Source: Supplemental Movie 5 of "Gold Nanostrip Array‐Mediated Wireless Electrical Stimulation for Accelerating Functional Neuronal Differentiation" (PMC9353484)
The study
The authors culture neural stem cells, isolated from the forebrains of E13.5 C57BL/6 mouse embryos, on an array of gold nanostrips under a rotating magnet. The changing magnetic field induces electrical signals in the strips, and the authors test what this does to differentiation of the cells.

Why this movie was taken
It is part of a test of how the differentiated cells respond to neurotransmitters. The cells grew on the gold nanostrip array for 5 days, with the magnet rotating at 300 rpm for 20 min a day. They were loaded with the calcium dye Fluo-4 AM (green, brighter when intracellular calcium rises), imaged on a confocal microscope and given GABA (500 µM). There is one panel, labelled GABA. Numbered red circles are drawn on some frames; the paper does not say exactly what they mark. Scale bar 50 µm. No clock is printed, and the frame interval and the moment GABA is added are not given.

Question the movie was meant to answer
Does calcium in these cells change when GABA is applied, and if so, where and when?

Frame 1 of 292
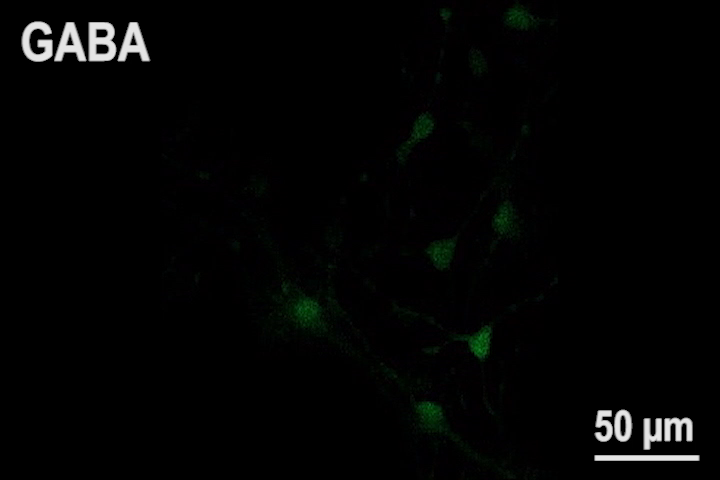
These cells descend from embryonic forebrain neural stem cells, which can produce neurons and glia, and after five days on the nanostrips several look neuron-like. They have compact somata about 10-15 µm across that send out thin processes, and one bright cell extends several from an angular body. A broader cell with a hazy margin could be glial or partly out of focus; shape alone cannot settle identity.

At rest, pumps and exchangers hold cytosolic calcium near 100 nM, far below the level outside. GABA opens GABA-A receptors, which are chloride channels. In immature neurons, the importer NKCC1 typically keeps internal chloride high, so chloride leaves, the membrane depolarizes and voltage-gated calcium channels can open. Once the exporter KCC2 dominates, GABA usually inhibits instead. A calcium rise would therefore suggest functional receptors and probably an immature chloride gradient, although astrocytes can also respond to GABA.

For now the cells appear to be near baseline: Fluo-4 is dim in the somata, barely traces the processes, and no cell stands out as strongly active. Differences between cells may reflect dye loading or thickness as much as calcium, so each cell must be compared with itself. One frame cannot exclude spontaneous activity or show whether GABA has arrived.

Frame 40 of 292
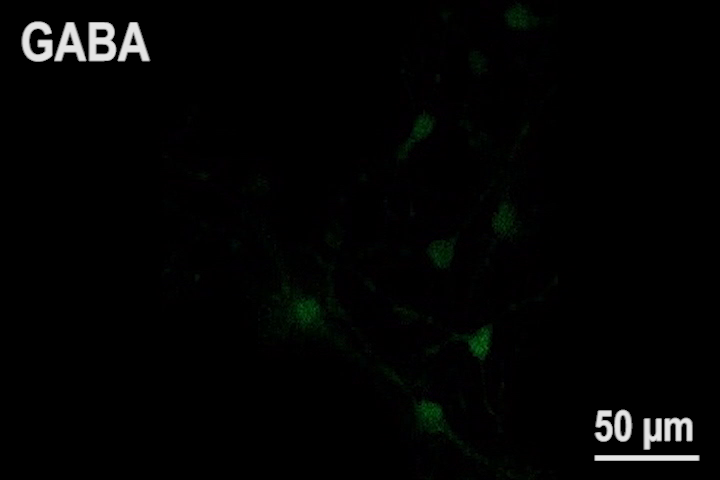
The cells remain at resting calcium through this stretch: no soma or process rises above its own starting level, and no wave passes from cell to cell. The one shared change is a step. Between frames 15 and 16 Fluo-4 drops by roughly 15% in almost every soma at once, then stays nearly level to frame 40, and the fine branches of the angular cell become harder to trace. Bleaching would sink gradually, and calcium would hardly fall by the same fraction in unconnected cells within one image, so a change in laser, detection or focus is the likeliest cause. A disturbance while solution was being added is possible but only a guess.

This quiet suggests that extrusion pumps are balancing calcium leak and that few voltage-gated calcium channels are opening. Each recorded image is held for about five movie frames, so very brief transients could fall between images. Either GABA has not yet reached the cells or it has not raised their calcium. Any later rise should be judged against the level after the step.

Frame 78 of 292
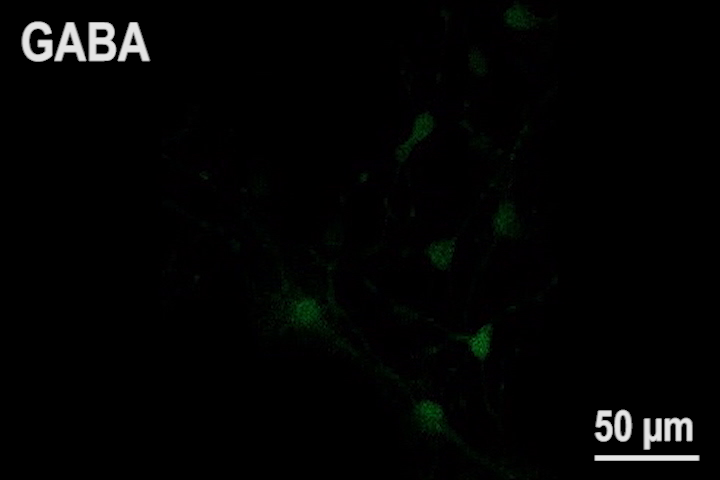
The two-lobed cell is probably beginning to raise its calcium, while most somata stay at rest. From about frame 59 its narrow lobe gains Fluo-4, reaching roughly half above its own baseline by frame 78, and the rounded lobe is about 15% up. A small spot lying beyond the narrow lobe brightens over the same frames, to more than twice its earlier level, and is perhaps a varicosity or a neurite tip. The angular, triangular and hazy-edged somata change by little more than their own flicker, so a brighter laser does not explain it.

The narrow lobe is a stout process or a second small cell. If it is a process, its large membrane area for its volume would let a small calcium current show there before it shows in the soma. GABA could be opening calcium channels by depolarizing an immature neuron, but spontaneous activity would look the same, and the moment of addition is unmarked. There are no synchronized bursts of the kind connected networks can produce in older cultures.

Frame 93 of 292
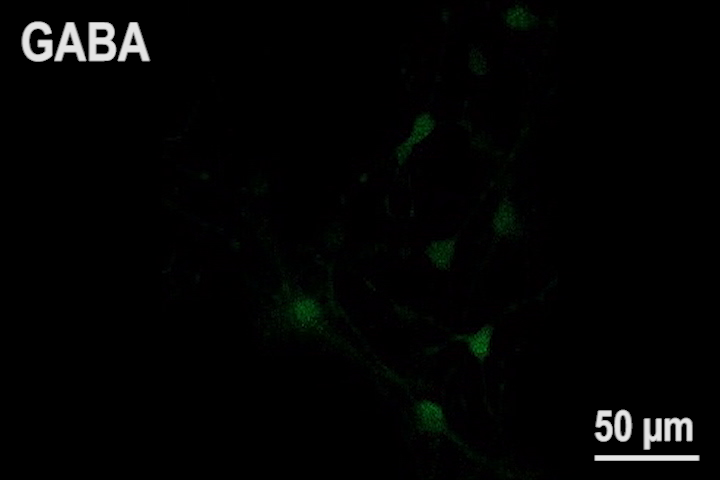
The two-lobed cell now raises its calcium more clearly. Between frames 78 and 93 Fluo-4 in the narrow lobe climbs from about half above baseline to nearly double, the neck between the lobes fills in, and the rounded lobe goes from about 15% to 40% above its own resting level. The triangular, angular and hazy-edged somata change by only a few percent, so calcium is probably rising in this cell alone.

Because both lobes and the neck gain signal in the same frames, they more likely share one cytosol, a soma with a stout process, than belong to two cells. The narrower part is ahead in proportion, which fits entry through a surface that is large for its volume, though its dim baseline also exaggerates the ratio. The small spot beyond it keeps its raised signal.

The hazy-edged cell, the possible glial candidate, shows no comparable rise and no wave spreads from it, so there is no sign here of astrocytic store release after GABA. Without the time of GABA addition, cause and latency remain open.

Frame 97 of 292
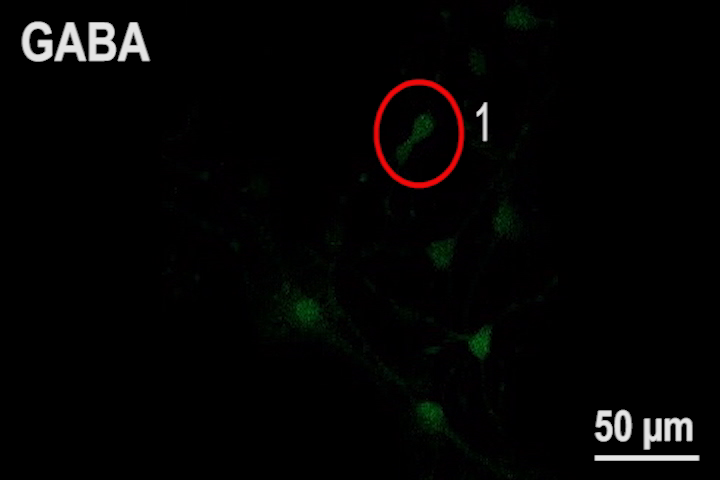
The two-lobed cell is already above its resting calcium when the authors circle it as cell 1. This is the recorded image directly after frame 93, and both lobes hold or slightly extend their rise: the rounded lobe is about 45% above baseline and the narrow lobe about double. The triangular and angular somata stay at their own levels, so there is no shared change in signal here.

The circle therefore marks a cell in the early part of its rise, not a resting one, and its resting reference is the level before about frame 59. The small spot beyond the narrow lobe also stays raised, although the authors do not circle it.

Calcium entry through channels opened by GABA depolarization would explain a slow build-up in a single soma and its stout process, and so would spontaneous activity. The circle does not establish when GABA arrived.

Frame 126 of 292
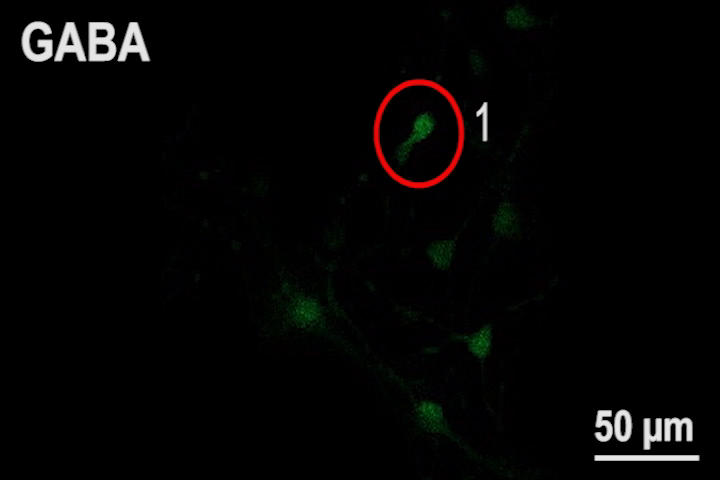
Cell 1 drives most of its calcium rise in this interval, now mainly in the soma. Fluo-4 in the rounded lobe climbs steadily from about 45% above baseline to more than two and a half times baseline by frame 126, while the triangular and hazy-edged cells stay near their own levels and the angular cell drifts down slightly. A brighter laser would lift every cell, so calcium is probably rising in this one cytosol.

The narrow lobe, which led at first, adds little more and stays near double, so the rounded lobe becomes much the brighter part. In a stout process, extrusion could catch up with entry early, while a soma with more volume and more stores fills more slowly and keeps going. A second small spot, on a line with the first beyond the narrow lobe, brightens briefly around frames 107-121.

A gradual rise fits GABA depolarizing an immature neuron and opening voltage-gated channels, perhaps with release from stores. Its neighbours may have fewer receptors or lower internal chloride. Spontaneous activity remains possible, since GABA's arrival is unmarked.

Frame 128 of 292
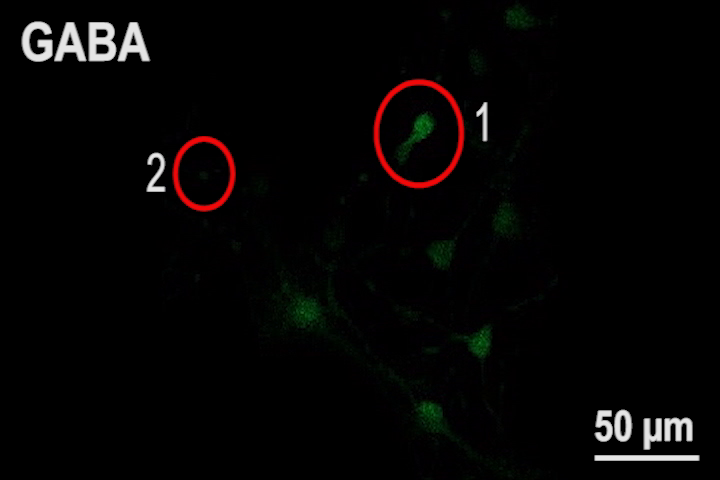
No cell has had time to change here: these frames repeat one recorded image, in which cell 1 is high, with the rounded lobe brighter than the narrow one. This pair cannot tell a plateau from a continuing rise.

The authors now circle a second site, well away from cell 1, where Fluo-4 shows only a speck a few micrometres across, still at or barely above its earlier level. That is smaller than the somata here, so it could be a varicosity or process tip, a small cell with little dye, or the only visible part of a cell at resting calcium. A faint thread beside it favours a process.

If site 2 later rises while the cells between stay quiet, that would favour each responding to GABA, or being spontaneously active, over a wave spreading from cell 1.

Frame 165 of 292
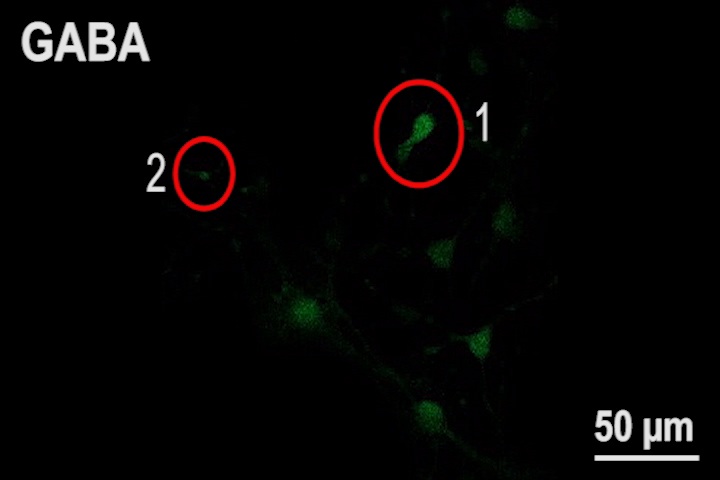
Cell 1 brings its calcium to a peak in this interval. Fluo-4 in the rounded lobe keeps climbing to about three times baseline near frame 155, then is slightly lower by 165, while the narrow lobe reaches about two and a half times its own. Extrusion, uptake or reduced entry is probably now catching up.

Site 2 starts a clear rise of its own. Its speck gains from about frame 131, is doubled by 145 and stands at more than three times its resting level by 165, with a thin process beside it filling in as well. A separate small spot by the next dim cell brightens around frames 160-165. These look like neurite varicosities or growing tips. In cultured embryonic hippocampal neurons, growth cones make slow, local calcium waves spontaneously (PMC4061854), so such a signal need not require GABA. A local focus shift is less likely for site 2, because the speck at what will stay a dim site nearby does not change.

The triangular and angular somata do not rise, and the spots beyond cell 1's narrow lobe fade, so no front crosses from cell 1. An outlying soma beyond cell 1 is slowly brightening.

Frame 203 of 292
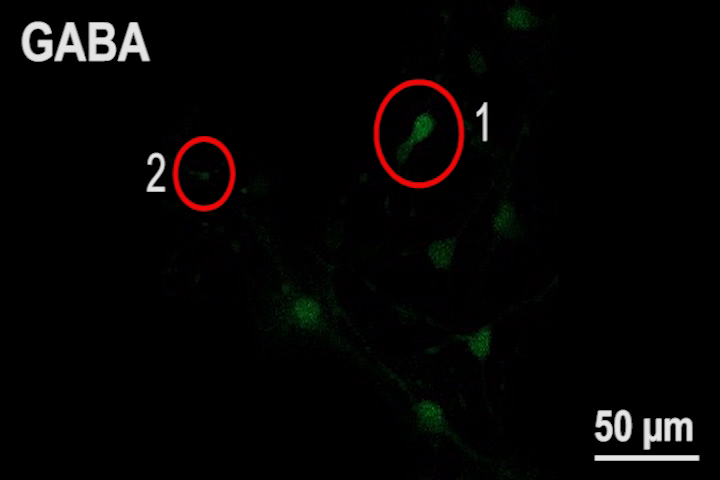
Cell 1 is lowering its calcium, slowly and partway. Fluo-4 in the rounded lobe falls from about three to about two and a half times baseline between frames 165 and 203, and the narrow lobe falls in step, to about double. The triangular and hazy-edged cells do not fall, so bleaching alone is a weaker explanation, though a bright, calcium-bound dye can also bleach.

A gentle decline in both lobes would mean that plasma-membrane pumps, sodium-calcium exchange and uptake into stores now outpace entry. If GABA is still present, its receptors may be desensitizing, as they do at high doses in other neurons, or calcium channels may be inactivating; neither is visible here.

Site 2 holds its raised calcium for a while and then begins to recover. Its speck stays at about three times rest through frame 184, eases to roughly two and a half times by 203, and its thin process follows it. A rise over several images, a plateau and a gradual fall is the course of a slow local calcium transient rather than flicker. The small spot near the dim cell stays up as well.

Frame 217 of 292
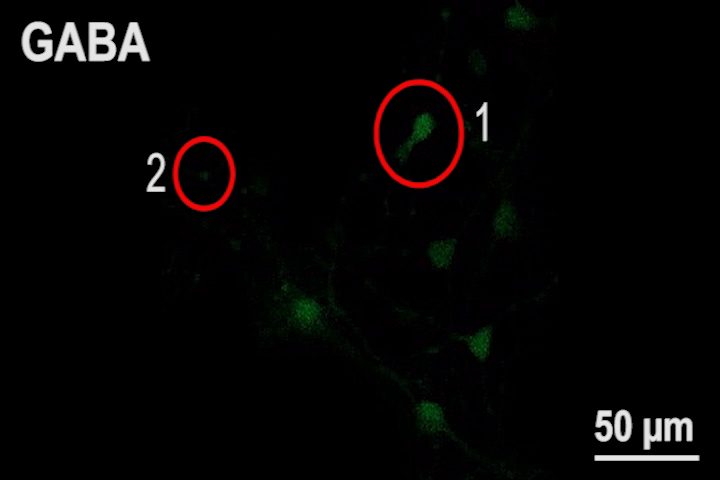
Cell 1 and site 2 both keep recovering. Between frames 203 and 217 Fluo-4 in cell 1's rounded lobe slips further, though it is still more than twice baseline, and the narrow lobe slips with it. The angular cell loses almost nothing, so most of this is probably calcium being cleared rather than shared bleaching.

There is no rapid fall, which suggests that the cell is not simply recovering from a single burst of channel opening. In many neurons, pumps and exchange clear such a load within seconds, but with no known frame interval that comparison stays loose. Some residual entry, or slow return of calcium from mitochondria, could keep the level up.

Site 2 falls from about two and a half to under two times its resting level and its side process fades, so its transient is nearly over. Meanwhile a small spot beside the hazy-edged cell begins to brighten, by about a quarter by frame 217, while the soma next to it stays level. That is a faint start of another local change, too small as yet to separate from a slight focus shift.

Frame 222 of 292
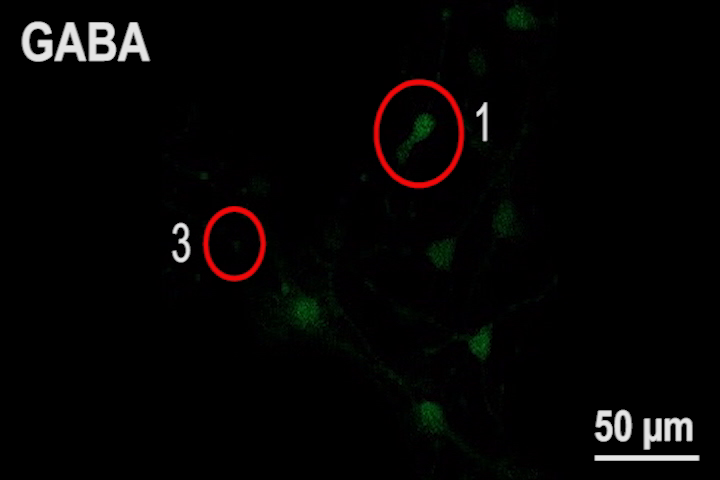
Cell 1 continues its slow recovery, and no new cell rises, across what is a single step from one recorded image to the next. Its rounded lobe eases again, still about twice its resting level, and the narrow lobe holds. The triangular, angular and hazy-edged cells keep their own levels.

The authors now circle site 3, a speck a few micrometres across between site 2 and the hazy-edged cell, and drop the circle around site 2, whose transient has mostly subsided although the speck is not quite back to rest. Fluo-4 at site 3 is barely visible and, if anything, fainter than at 217, within its usual flicker. Site 3 could be a varicosity, a process tip or a small, poorly loaded cell, and this dim level is best taken as its baseline. It does not yet show a response to GABA. The small spot beside the hazy-edged cell keeps the slight gain it has just made.

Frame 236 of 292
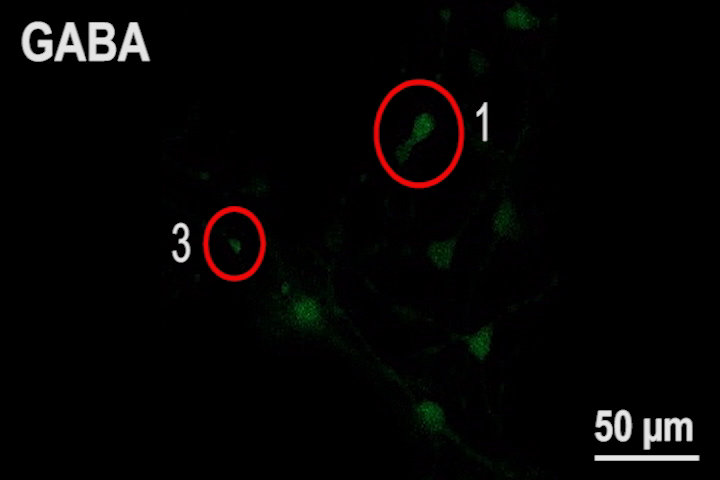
Site 3 now raises its calcium, and much more sharply than cell 1 or site 2 did. Its Fluo-4 stays barely visible through frame 231, is about four times its resting level in the next image, and is over five times by 236. The small spot beside the hazy-edged cell adds nothing at the same moment and site 2 keeps fading, so a general focus or laser change is unlikely, though local movement into the focal plane remains possible.

If site 3 is a varicosity or process tip, its large membrane area for its tiny volume would let a modest calcium current raise its concentration quickly, whereas a soma fills more slowly. GABA depolarization opening voltage-gated channels could supply that current. So could spontaneous activity: growth cones of cultured embryonic neurons raise calcium locally without any added transmitter (PMC4061854).

Cell 1 eases a little further, to about twice its resting level, and the hazy-edged and triangular cells hold steady. With no visible wave linking the sites, separate local events fit better than spread from cell 1, and the long lag suggests different sensitivity or triggers.

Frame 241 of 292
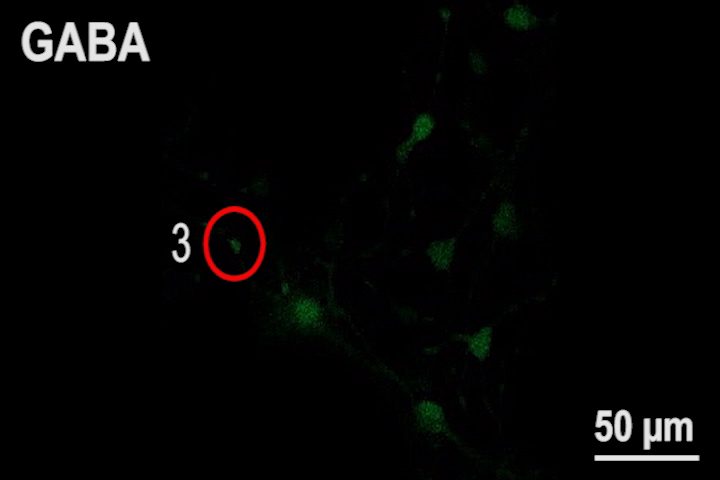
Site 3 keeps some of its raised calcium but has probably stopped climbing: its Fluo-4 is still distinct at frame 241, though a little weaker than at 236. In a structure this small, the dip is close to flicker, so it is only a possible start of recovery. If it continues, the same large membrane area relative to volume that could let calcium rise quickly would also let pumps and exchangers clear it quickly, unlike the prolonged elevation in cell 1.

Cell 1 holds its calcium in both lobes, and its circle disappears without any matching drop in signal, so the circle's end does not mark the end of its response. The triangular, angular and hazy-edged cells stay at their own levels. Fine neurites near the hazy-edged cell and above cell 1 show slightly better, but in scattered pieces with no travelling front, so they do not reveal a signal connecting cell 1 to site 3.

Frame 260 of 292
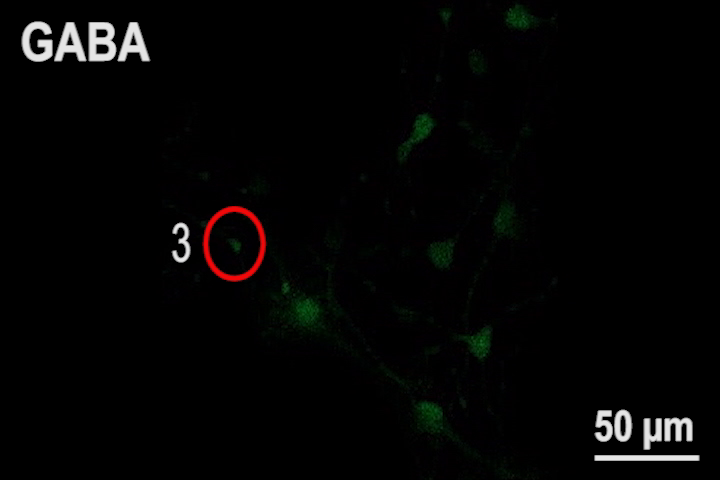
Site 3 keeps most of its raised calcium, easing only from about five to four and a half times its resting level by frame 260. It rose within one or two images but has not cleared over nearly thirty frames, which weakens my earlier suggestion that so small a structure would recover quickly. Continued calcium entry, perhaps through channels held open by lasting depolarization, could balance extrusion there. A lasting step would also follow if the structure had moved into focus and stayed, so the calcium reading remains probable rather than certain.

The small spot beside the hazy-edged cell is also rising. Its Fluo-4 gains by about a third over this interval, to roughly twice its early level, while the soma beside it does not, so a neurite tip or fine protrusion is probably filling on its own.

Cell 1 goes on lowering its calcium, from about twice baseline to a little less. The triangular and angular somata stay near their own levels. A long, fine neurite passing near the angular cell is easier to trace from frame 251 on, with no advancing front and no soma changing with it; a small focus change would explain that as well as calcium would.

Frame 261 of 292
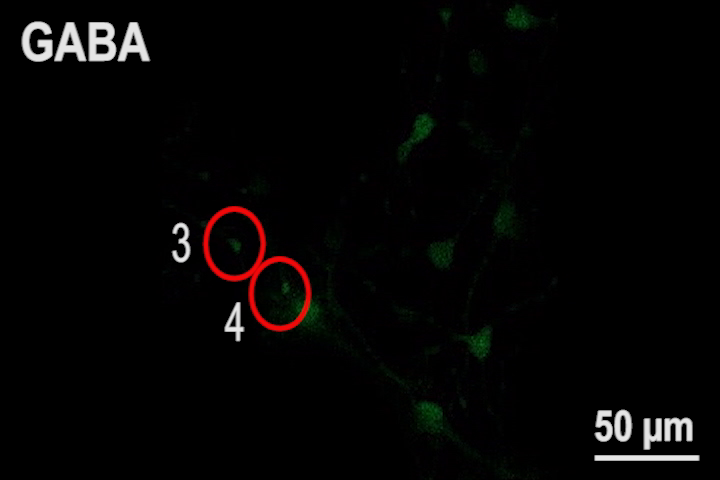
No cell or process could show a change between these two frames, because both come from the same recorded image. Site 3 and cell 1 are therefore as they were.

The authors now circle site 4, which takes in the small spot beside the hazy-edged cell and part of that cell's dim margin. The spot is not at rest: its Fluo-4 has climbed from about frame 208 to roughly twice its early level, so the circle marks a change already under way. A faint thread leads away from the spot, so it is probably a varicosity or growing tip resting on or near the larger cell, although a small protrusion of that cell is possible. The ring also crosses the edge of the hazy-edged soma, so that soma can be judged only by its uncovered part.

The position offers a useful test. If only the spots brighten, calcium is probably entering separate neurites; if the margin and soma rise too, the hazy-edged cell itself, possibly glial, would be responding. The spot did not jump when site 3 rose, so its slow climb looks like a separate event.

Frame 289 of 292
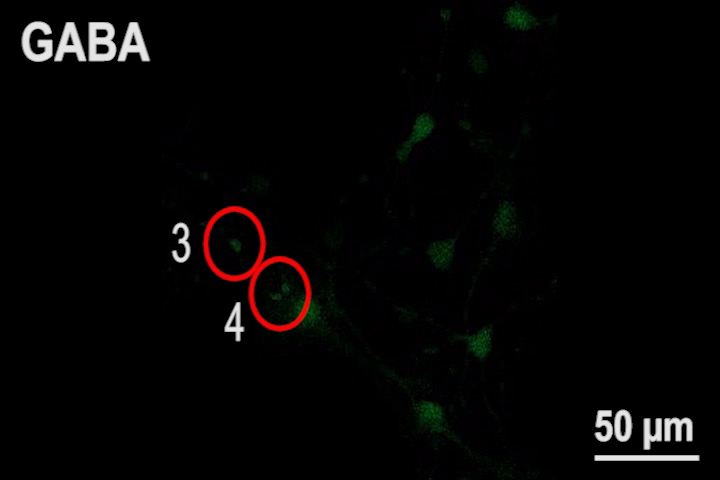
Site 4 now raises its calcium in a second small spot, a few micrometres from the one already raised there. Fluo-4 first shows the new spot at frame 265, reaches more than twice its earlier level by 270 and is somewhat weaker by 289. The first spot passes its peak and eases. The uncovered part of the hazy-edged soma does not rise with either, so calcium is probably entering neurite varicosities or tips rather than the possible glial cell as a whole. A local response in a fine protrusion of that cell, or a structure moving into focus, remains possible.

Like site 3, which stays over four times its resting level, the new spot appears within one or two images and does not clear at once. Cell 1 has lost most of its rise but remains about 70% above baseline. The triangular soma holds steady and the angular one is slightly dimmer, whereas the outlying soma beyond cell 1 has crept up throughout and is now some 80% above its early level. The events are therefore sparse, staggered and slow to clear. GABA depolarizing a few sensitive compartments could explain them, but without its arrival time, spontaneous activity cannot be excluded.

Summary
These neural stem cell descendants include neuron-like cells and possibly glia. Pumps and exchangers keep their resting calcium low. In immature neurons, GABA typically lets chloride leave, depolarizing the membrane and opening voltage-gated calcium channels; in mature neurons it usually inhibits.

After a shared drop in Fluo-4 at frame 16, probably from imaging, most somata stayed near rest. Cell 1 began to rise at about frames 59-69, first in proportion in its narrow lobe, peaked near frame 155 at about three times baseline in the rounded lobe, and then recovered slowly, still about 70% up at 289. Site 2 made a slower, smaller transient: up from 131, over three times rest at 165-184, nearly back by 241. Site 3 jumped at frames 232-236 and stayed up. Of two spots at site 4, one climbed gradually from about 208 and the other appeared at 265-270. Sites 2 to 4 could be neurite varicosities or tips. No wave linked the sites. The slow recoveries suggest that entry or store release nearly matched extrusion, but channels, receptors and the chloride gradient were not measured.

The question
The movie answers partly. Calcium rises in cell 1 (compare frames 40, 97, 155 and 289), while neighbouring somata do not, and its outline stays in place. A slow rise and fall at site 2 is also well supported. Rises at sites 3 and 4 are clear in signal but less certain as calcium, because small structures can move into focus. The apparent dimming of the hazy-edged soma after 260 comes from the circle drawn over its edge, so it gives no evidence of a focus shift; its uncovered part stays level. GABA's arrival is unmarked, the frame interval is unknown and no vehicle control is shown, so the movie cannot establish that GABA caused these changes or give their latency. Circle 1 appears after its cell has begun to rise, so circles do not mark addition.

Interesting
1. Among the clear somata, only cell 1 makes a large rise and recovery. An outlying soma beyond it gains steadily, by some 80% from frame 21 to 289, which could be a slow calcium rise or drifting focus. In immature hippocampal cultures about two thirds of neurons responded to a GABA-A agonist (PMC3158756), so the sparse response here may reflect receptor number, chloride gradient or cell type. Gramicidin perforated-patch recording, bumetanide and later staining for neuronal, glial, NKCC1 and KCC2 markers could test this.

2. Cell 1 rises and recovers over many images, with its narrow lobe leading in proportion and its soma reaching the higher peak. Persistent depolarization, store release or slow clearance could explain this. I am confident in the time course, less in its cause. Timed GABA washout, calcium channel blockers and store depletion would separate these.

3. Sites 2, 3 and 4 change at different times without a matching soma response. Local receptors or channels are one explanation. Growth cones of cultured hippocampal neurons also make slow spontaneous calcium waves, lasting about 20-200 s (PMC4061854), which is a strong alternative. My confidence that these are GABA responses is low. A recording without GABA, fast z-stacks with a calcium-insensitive dye, local GABA puffs and a GABA-A blocker would test it.

